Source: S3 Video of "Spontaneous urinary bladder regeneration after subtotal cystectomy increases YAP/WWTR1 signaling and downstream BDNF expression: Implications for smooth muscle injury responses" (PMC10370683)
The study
The authors compare bladder responses to subtotal cystectomy (surgical removal of most of the bladder), simple incision and outlet obstruction in rats, together with scratch wounds of cultured human bladder smooth muscle cells, and test what YAP/WWTR1 and BDNF signalling do in them.

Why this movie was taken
To look at cells inside whole bladder tissue rather than in a culture dish. A bladder from a 12-week-old mouse was removed, 50–75% of it was cut away, and the rest was sutured and kept in culture medium. AAV6-GFP virus was injected into the bladder wall in six regions to improve visualization of smooth muscle cells; green is GFP, and only discrete regions of the tissue are labelled. Single panel, spinning disk confocal time-lapse, 65 frames. Regions were followed overnight, but the frame interval and exact duration are not given. Scale bar 90 µm.

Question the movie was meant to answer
What do the labelled cells do over time in the bladder wall after ex vivo cystectomy: do they move or stay in place, and if they move, is it individually or together with the surrounding tissue?

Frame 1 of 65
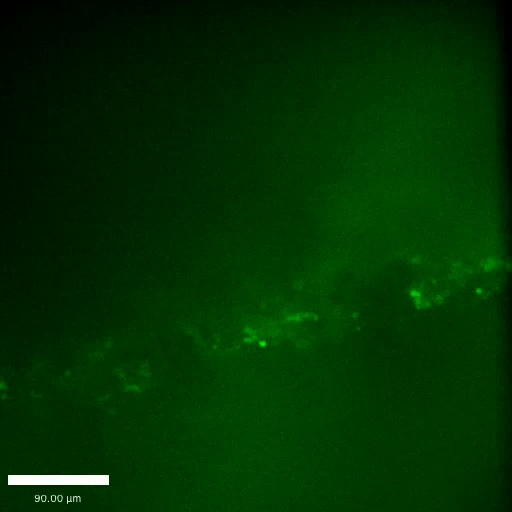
The bladder wall is a layered, contractile sheet: urothelium lines the lumen, a connective-tissue lamina propria lies beneath it, and outside that the detrusor holds bundles of long smooth muscle cells coupled to each other and to collagen-rich matrix. Normally these cells relax as the bladder fills and shorten together to empty it. Here most of the organ has been removed and the remnant sutured, so the cells face cut edges and altered tension without blood flow or nerve input from the body. The experiment asks whether they then crawl individually, travel with the wall, or stay put.

At the outset, GFP marks a sparse, broken band of cells or cell parts running obliquely through the wall, perhaps along a muscle bundle, tissue edge or injection track. One labelled profile is elongated, about 30 µm long, and others are compact or clustered. Detrusor cells are usually much longer, so these may be segments crossing the optical plane, rounded or damaged cells, or other cell types, since AAV6 is not strictly muscle-specific. The unlabelled surroundings still contain tissue; their diffuse glow is probably out-of-focus GFP and autofluorescence. The clusters' spacing provides the reference: individual migration should change it, whereas tissue movement should largely preserve it.

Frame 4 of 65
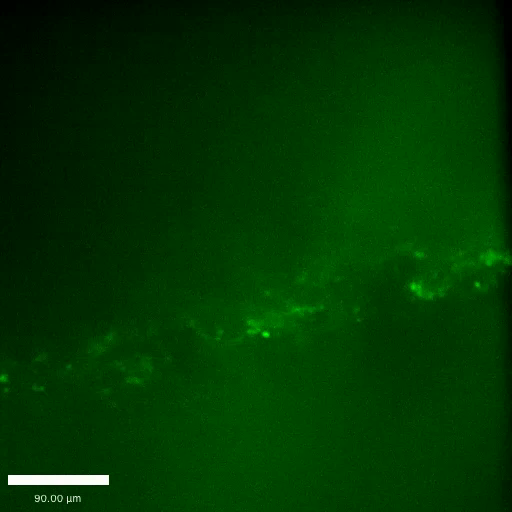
The labelled cells are travelling together, as if carried by the wall rather than crawling through it. Clusters at both ends and in the middle of the band all shift about 6–8 µm in the same direction, mostly across the band's long axis, advancing by a similar amount in each frame and keeping their order and nearly all their spacing. Independently migrating cells would be expected to differ in speed and direction. Cells held by matrix and neighbour contacts would instead move as a unit if the cut, sutured detrusor were contracting, relaxing or settling. Stage or sample drift would look the same, because no fixed tissue landmark is visible.

The motion is not perfectly rigid: the central and outer clusters draw a few micrometres closer, hinting at slight local shortening or tilting of the wall. The elongated profile becomes thinner and more broken, while other spots sharpen. This probably reflects tissue passing through the focal plane rather than cells reshaping or newly expressing GFP.

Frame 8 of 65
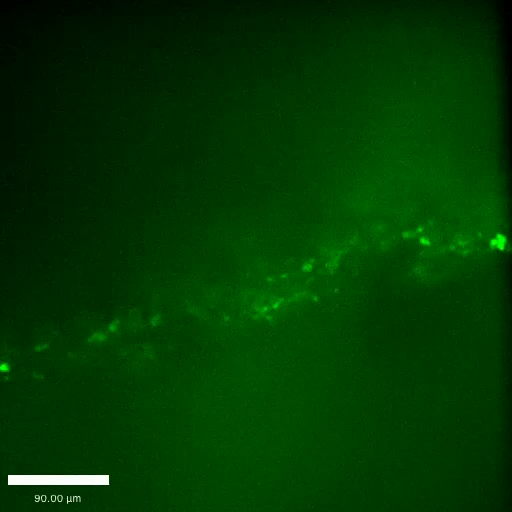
The labelled cells keep travelling as one group, with the wall still the likely carrier. Clusters that can be followed move about 9–11 µm at one end of the band and 12–14 µm at the other, in the same direction as before, and no cell overtakes or leaves its neighbours. The steady, one-way advance fits slow viscoelastic settling or sustained tension in the cut wall better than the brief, reversible contractions known in detrusor, though stage drift remains possible.

The end that moves farther also shifts a few micrometres outward along the band, so the earlier hint of shortening does not continue; the tissue seems instead to tilt or stretch slightly.

Along much of the band, profiles on the leading side sharpen while those on the trailing side, including the curved cluster, fade. Such a coordinated swap suggests a sloping sheet of tissue passing through the optical section, bringing already labelled cells into focus, rather than cells dying or newly expressing GFP.

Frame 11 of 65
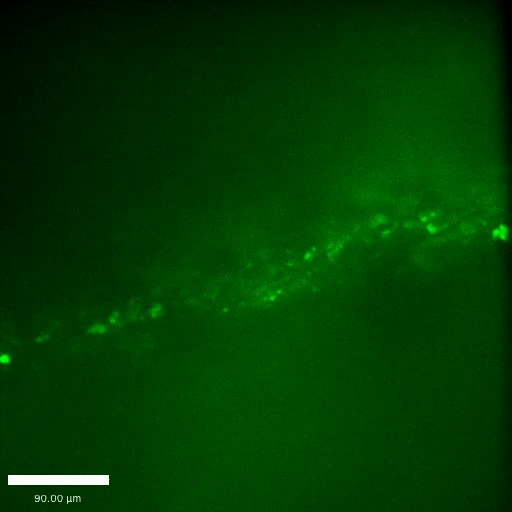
The labelled cells are still carried as a group, but the wall's advance now slows. They first continue across the band's long axis, then nearly stall in the last step, where a small shift along the band, roughly 1–2 µm, also partly reverses. Because separate clusters slow together, a shared mechanical cause is more likely than cells independently stopping: the cut wall may be approaching a new balance between muscle tension and stretched matrix, or the specimen's drift may have eased. One slow step cannot distinguish a pause from an end.

Over the interval, clusters advance about 8 µm at one end and 9–12 µm toward the other, keeping their order. A pair of compact profiles near the faster end shifts a few micrometres outward relative to its neighbours, more consistent with uneven strain or tilt than crawling. Leading-side profiles keep sharpening while trailing ones fade, supporting a sloping sheet moving through focus; new GFP expression need not be invoked.

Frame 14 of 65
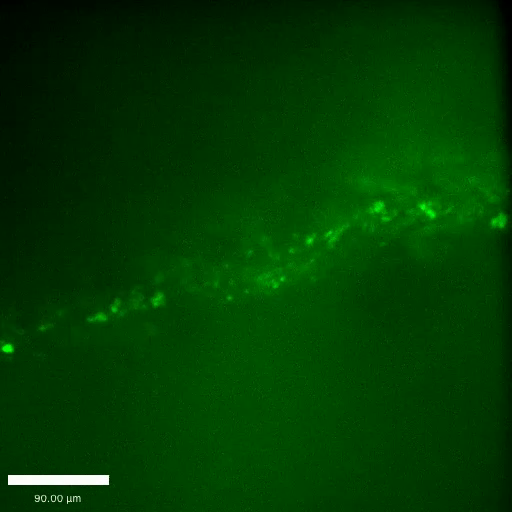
The wall carries its labelled cells onward again, so the stall in the last note was a pause, not the wall reaching a new mechanical balance. Clusters advance about 10–12 µm across the band, with the middle and upper parts slightly ahead of the lower end, and they keep their order. The pace is uneven but shared: clusters at both ends and between take a moderate step, a small one, then the largest, about 5 µm. Cells crawling independently would not be expected to change speed together. Intermittent detrusor contraction on top of slow settling, or stick-slip of the specimen, could produce this rhythm. A small shift along the band that reverses in the last step could equally be imperfect stage return between regions.

The band's ends draw perhaps 2–4 µm closer, a strain of 1% or less. Close-set spots near the upper end merge into one profile while faint streaks sharpen on the leading side, probably because the tilted sheet is still passing through focus.

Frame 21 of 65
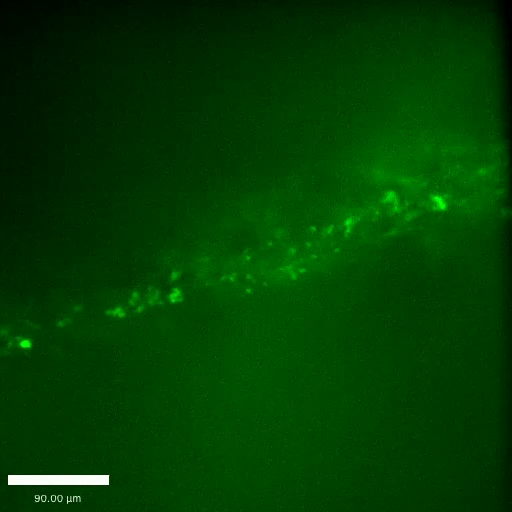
The wall still carries its labelled cells together, but its main motion has turned from across the band to along it. Clusters from the lower end to the middle travel about 16 µm lengthwise in near lockstep, while the two bright upper clusters move only about 12–14 µm. The advance comes in shared spurts, with pauses or slight reversals between, yet leaves a net shift. That makes the stage-return error suggested earlier insufficient by itself, though specimen drift remains possible.

The lag closes the gap between the middle and upper clusters by about 4–5 µm, roughly 10%, while spacing lower down barely changes. Local detrusor shortening or buckling could do this, as could layers sliding or tilting through focus; whole-sample drift alone would not. A thin streak about 45 µm long sharpens beneath the upper clusters, then begins to fade. It is probably a muscle cell or bundle lying lengthwise and briefly crossing the optical plane. No cell clearly migrates on its own.

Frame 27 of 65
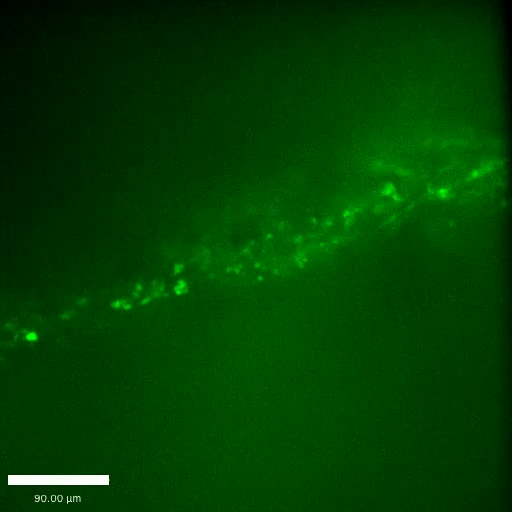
The wall still carries its labelled cells, but it now deforms inside as it moves. Most of the advance comes early in steps shared along the band, followed by a near stall across the band and a lengthwise back-and-forth of about 4–6 µm that every region makes together, as a whole-sample or stage movement would. The lower clusters shift about 8–9 µm obliquely, while the upper half moves about 6–9 µm mainly across the band, so the lengthwise phase has weakened there.

In the middle, spots on the trailing side travel about 10 µm further lengthwise than the row opposite, which hardly moves along the band at all. Several neighbouring spots on the trailing side share this advance, which fits muscle bundles or layers sliding past one another better than individual crawling. Uneven detrusor tension or relaxation of the cut wall could drive this shear; tilt through focus may exaggerate it, but uniform stage drift cannot create it.

At the upper end, an elongated profile roughly 25–30 µm long sharpens while the neighbouring cluster changes outline. These are probably cells entering and leaving the optical plane.

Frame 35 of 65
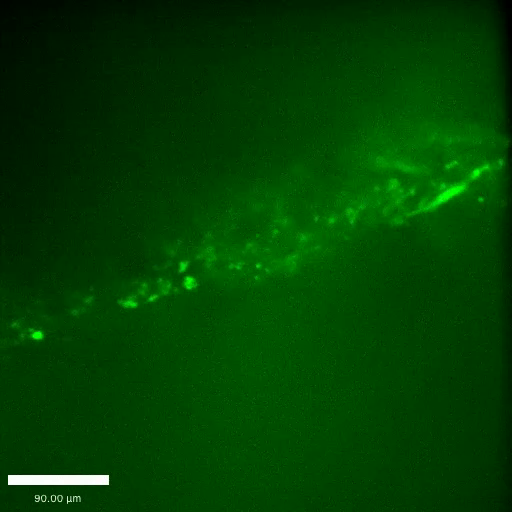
The wall now moves slowly and unevenly, shortening between its lower and middle parts. The lower clusters creep about 5–9 µm, mainly along the band, while the middle spots shift only about 1–3 µm, so the gap closes by several micrometres. The upper cluster instead moves about 6 µm, mostly across the band. Local detrusor shortening, folding or sliding layers could cause this; uniform stage drift could not. Nearest neighbours still largely stay together, with no clear solitary crawler.

At the upper end, GFP reveals a tapered spindle about 60 µm long, with a thin continuation toward the elongated profile noted earlier. This is the clearest smooth-muscle-like cell so far, although a fibroblast or two cells end to end remain possible. A faint streak sharpens along its length into a thick body, while a broad pale patch at its lower tip appears and then shrinks. Tissue tilting into focus explains this better than a cell growing, though some shape change cannot be excluded.

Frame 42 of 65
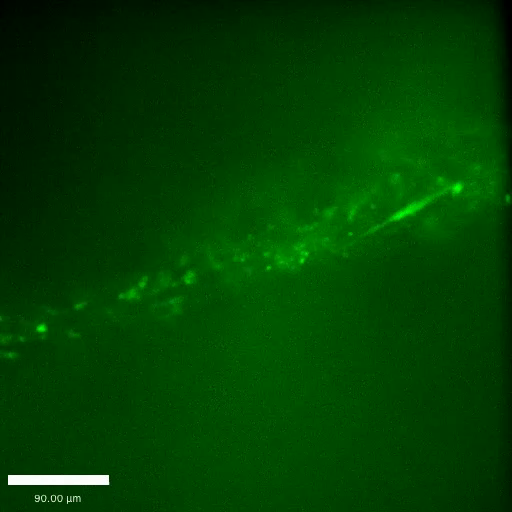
The wall creeps and shears at first, then shifts abruptly, probably in depth more than sideways. Before the jump the lower clusters move only about 2–5 µm and the upper ones 1–2 µm, but trailing-side spots in mid-band again advance about 8–10 µm lengthwise while the row opposite barely moves, so bundles or layers keep sliding past each other. Then, in one step, labelled cells all along the band move only about 3–5 µm, yet streaks on one side fade while a curved profile and compact spots appear on the other. The new set remains in view afterwards, so a brief contraction that relaxes again fits poorly; lasting slippage of the sutured tissue or a focus change could each cause such a shared jump.

The spindle now shows a thick middle, two tapering ends and a visible length of about 95 µm, so the earlier 60 µm was probably only part of it. Its lower end had already filled in by roughly 20 µm before the jump, and its body keeps its line and largely overlaps its former position across it, which supports this being one profile throughout. This strengthens the case for a detrusor muscle cell, though end-to-end cells remain possible. Its brightest part moves roughly 30 µm toward mid-band, but nearby clusters do not follow. A tilted cell crossing the optical plane therefore explains this better than crawling or lengthening.

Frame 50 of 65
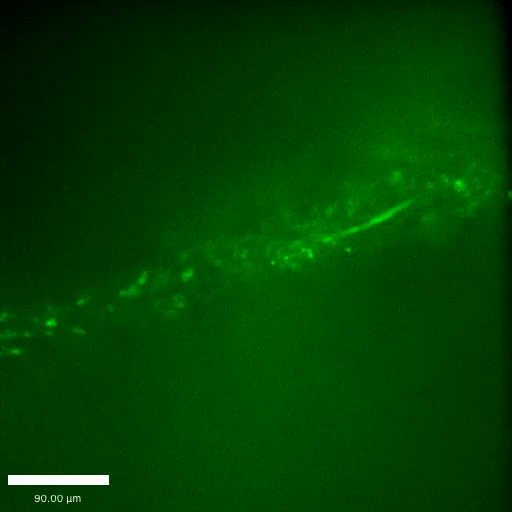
The spindle's bright body slides toward mid-band past its neighbours, while the rest of the wall only creeps. The thick middle moves about 25–30 µm in one short burst after an initial near standstill, then stops and holds its new place. The compact spot at its upper tip moves only about 4 µm, so the bright body and spot separate, and mid-band spots drift about 5–9 µm the opposite way.

The cell's ends are less certain than its body. The body moves along a line that a faint tail had already marked almost to the same point, so the lower tip shifts clearly less than the body, while the upper taper dims and for a time still links faintly to the compact spot. That favours a long, slightly inclined cell of which different parts are in focus in turn, or cell contents shifting inside a stretched cell, over the whole cell being displaced. The rest of the band keeps its appearance during the burst, so a focus change of the entire section does not explain it; a small local tilt could, and individual gliding along matrix or a muscle bundle remains a real possibility.

Near the lower end, the brightest cluster advances about 9 µm while those nearer the middle move 2–4 µm, so local shortening or layer sliding continues there.

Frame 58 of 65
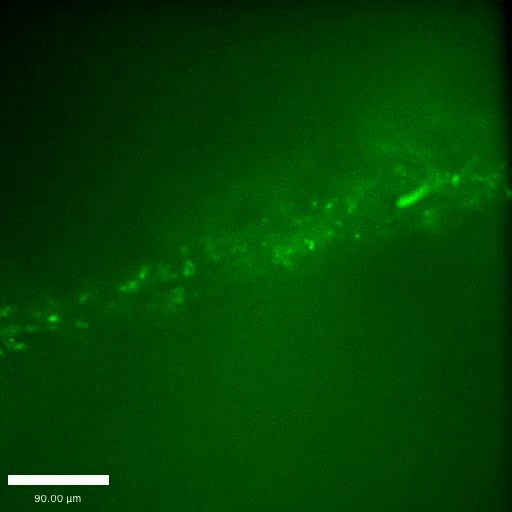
The spindle now appears to shorten and thicken while the surrounding wall only creeps. Its visible length falls from as much as 90 µm, with a tail that merges into mid-band spots, to about 35 µm, and its bright body becomes roughly twice as wide. The thin lower tail fades first. The remaining lower end then turns blunt and pulls toward the upper cluster, fastest late in the interval; it ends roughly 50–70 µm from the old tail tip, whereas the bright upper end shifts only about 15–20 µm. Retraction of one end, with cell volume packed into a shorter body, would fit a detrusor cell contracting after losing its anchorage, or a migrating cell withdrawing its rear. As the lower part goes, however, the faint stretch between body and upper spot brightens again, so the bright section has also slid back along the cell's line. A slightly inclined cell moving through the optical plane could therefore look the same, although the rest of the band does not change focus with it.

This reversal weakens the last note's case for gliding toward mid-band. Most other labelled cells keep their order and move about 4–8 µm, mainly across the band, so the wall still carries them; one small mid-band spot beside the vacated tail moves about 14 µm, perhaps through local shear.

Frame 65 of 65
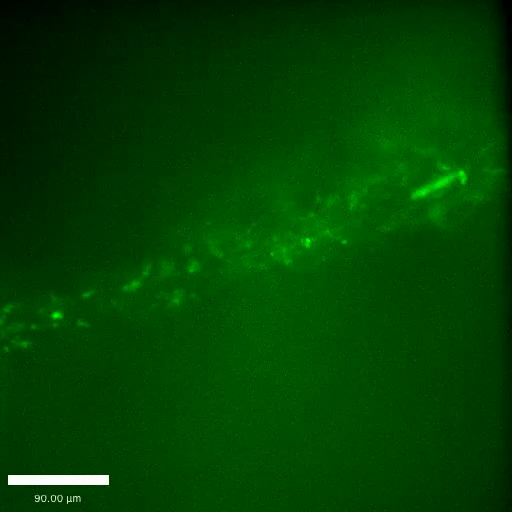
The labelled cells end the movie still largely held in the wall, which strains unevenly as it creeps. Lower clusters move about 3–4 µm up the band while the brightest mid-band cluster moves about 3–4 µm the opposite way, so their gap keeps closing; the upper spot and the patch below the spindle shift about 7–8 µm away from mid-band. Shortening in one region with stretch beside it could do this, as could layers sliding; uniform drift could not. The small mid-band spot beside the vacated tail slips about 12 µm toward the lower end, retracing the lengthwise shift it made in the previous interval. Such a there-and-back excursion looks more like local strain or tilt than directed migration.

The spindle's bright body extends from about 35 to 60 µm, filling in up to the upper spot while its lower end stays put. In the last step that end withdraws about 10 µm, leaving roughly 50 µm. This partial recovery weakens my contraction or rear-retraction reading: the upper part may simply have been out of focus. Collective transport with local deformation is well supported; autonomous migration remains unproven.

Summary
The detrusor is a network of smooth muscle cells bound to each other and to collagen, so force in a cut, sutured wall can carry many cells at once. Times are frame numbers, because the interval is not given. In frames 1–14, GFP-labelled cells move together across their band, in uneven but shared steps, keeping their order. By frame 21 the motion turns mainly lengthwise. A lower pair of clusters holds its spacing of nearly 140 µm to within about 1% from frame 11 to 27, while each cluster travels about 30 µm. Movement then slows. From about frame 21 the band also deforms internally: gaps close, and in frames 21–27 and 35–39 one mid-band row advances about 10 µm further than the row opposite. At frame 40 a different set of profiles comes into view in one step and stays, probably a change in depth. Near the upper end a spindle, probably a muscle cell, sharpens by frame 35 and spans about 95 µm at frame 42. Its bright body slides toward mid-band in frames 43–47, looks short and thick at 58 and partly recovers by 65. Settling, muscle tension or specimen drift could drive the shared motion; tissue also moves through focus.

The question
The movie answers this partly. The labelled cells do not stay in place: they move mainly together, first across the band and then along it, with shared changes of speed, most clearly in frames 1–27. Uneven movement within the band from frame 21 onward shows that uniform drift is not the whole explanation, although drift may supply much of the displacement because there is no fixed landmark. In the companion GFP movie (S2) another region also shifts as a unit, by about 10 µm over 16 distinct frames and in nearly the same direction across the field, which would fit shared drift, though the timing of the two cannot be matched. Individual migration is not shown convincingly. The spindle in frames 42–65 is the main candidate, but its bright body slides one way and then back, and a single optical plane cannot separate crawling from tilt. One small mid-band spot shifts up the band in frames 50–58 and returns by 65, so it makes no net headway of its own. Without an uncut bladder, the movement cannot be attributed to cystectomy.

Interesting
1. The shared advance slows from roughly 2–3 µm per frame early to below 1 µm after frame 27, with spurts and pauses. This could be viscoelastic settling with intermittent contraction; confidence is moderate for the slowing, low for the cause. Fiducial beads on tissue and dish, with and without a myosin or calcium-channel blocker, would separate drift, passive creep and contraction.

2. The lower clusters draw about 10–14% closer between frames 42 and 65, in a graded way: those at the outer end move most and those nearest the middle least. Part of the upper end meanwhile moves away from mid-band. Local contraction beside local elongation is known in isolated bladders (PMC6335571), and in the dye-labelled companion movie (S4) one end of a wall strip moves about 13 µm while the other hardly shifts. Regional shortening beside stretch could mark uneven load near sutures; confidence is moderate that deformation occurs, low that it is contractile. Z-stacks with collagen imaging would test folding and layer sliding, and YAP staining could show whether strained regions respond.

3. The spindle seems to shift, shorten and thicken, then partly recover, while the rest of the band shows no matching change of focus. It could be contracting, losing and remaking attachments, moving its contents within a stretched cell, or tilting slightly; confidence is low. A membrane label, a smooth-muscle-specific reporter and fast volumetric imaging would measure its true length and volume.

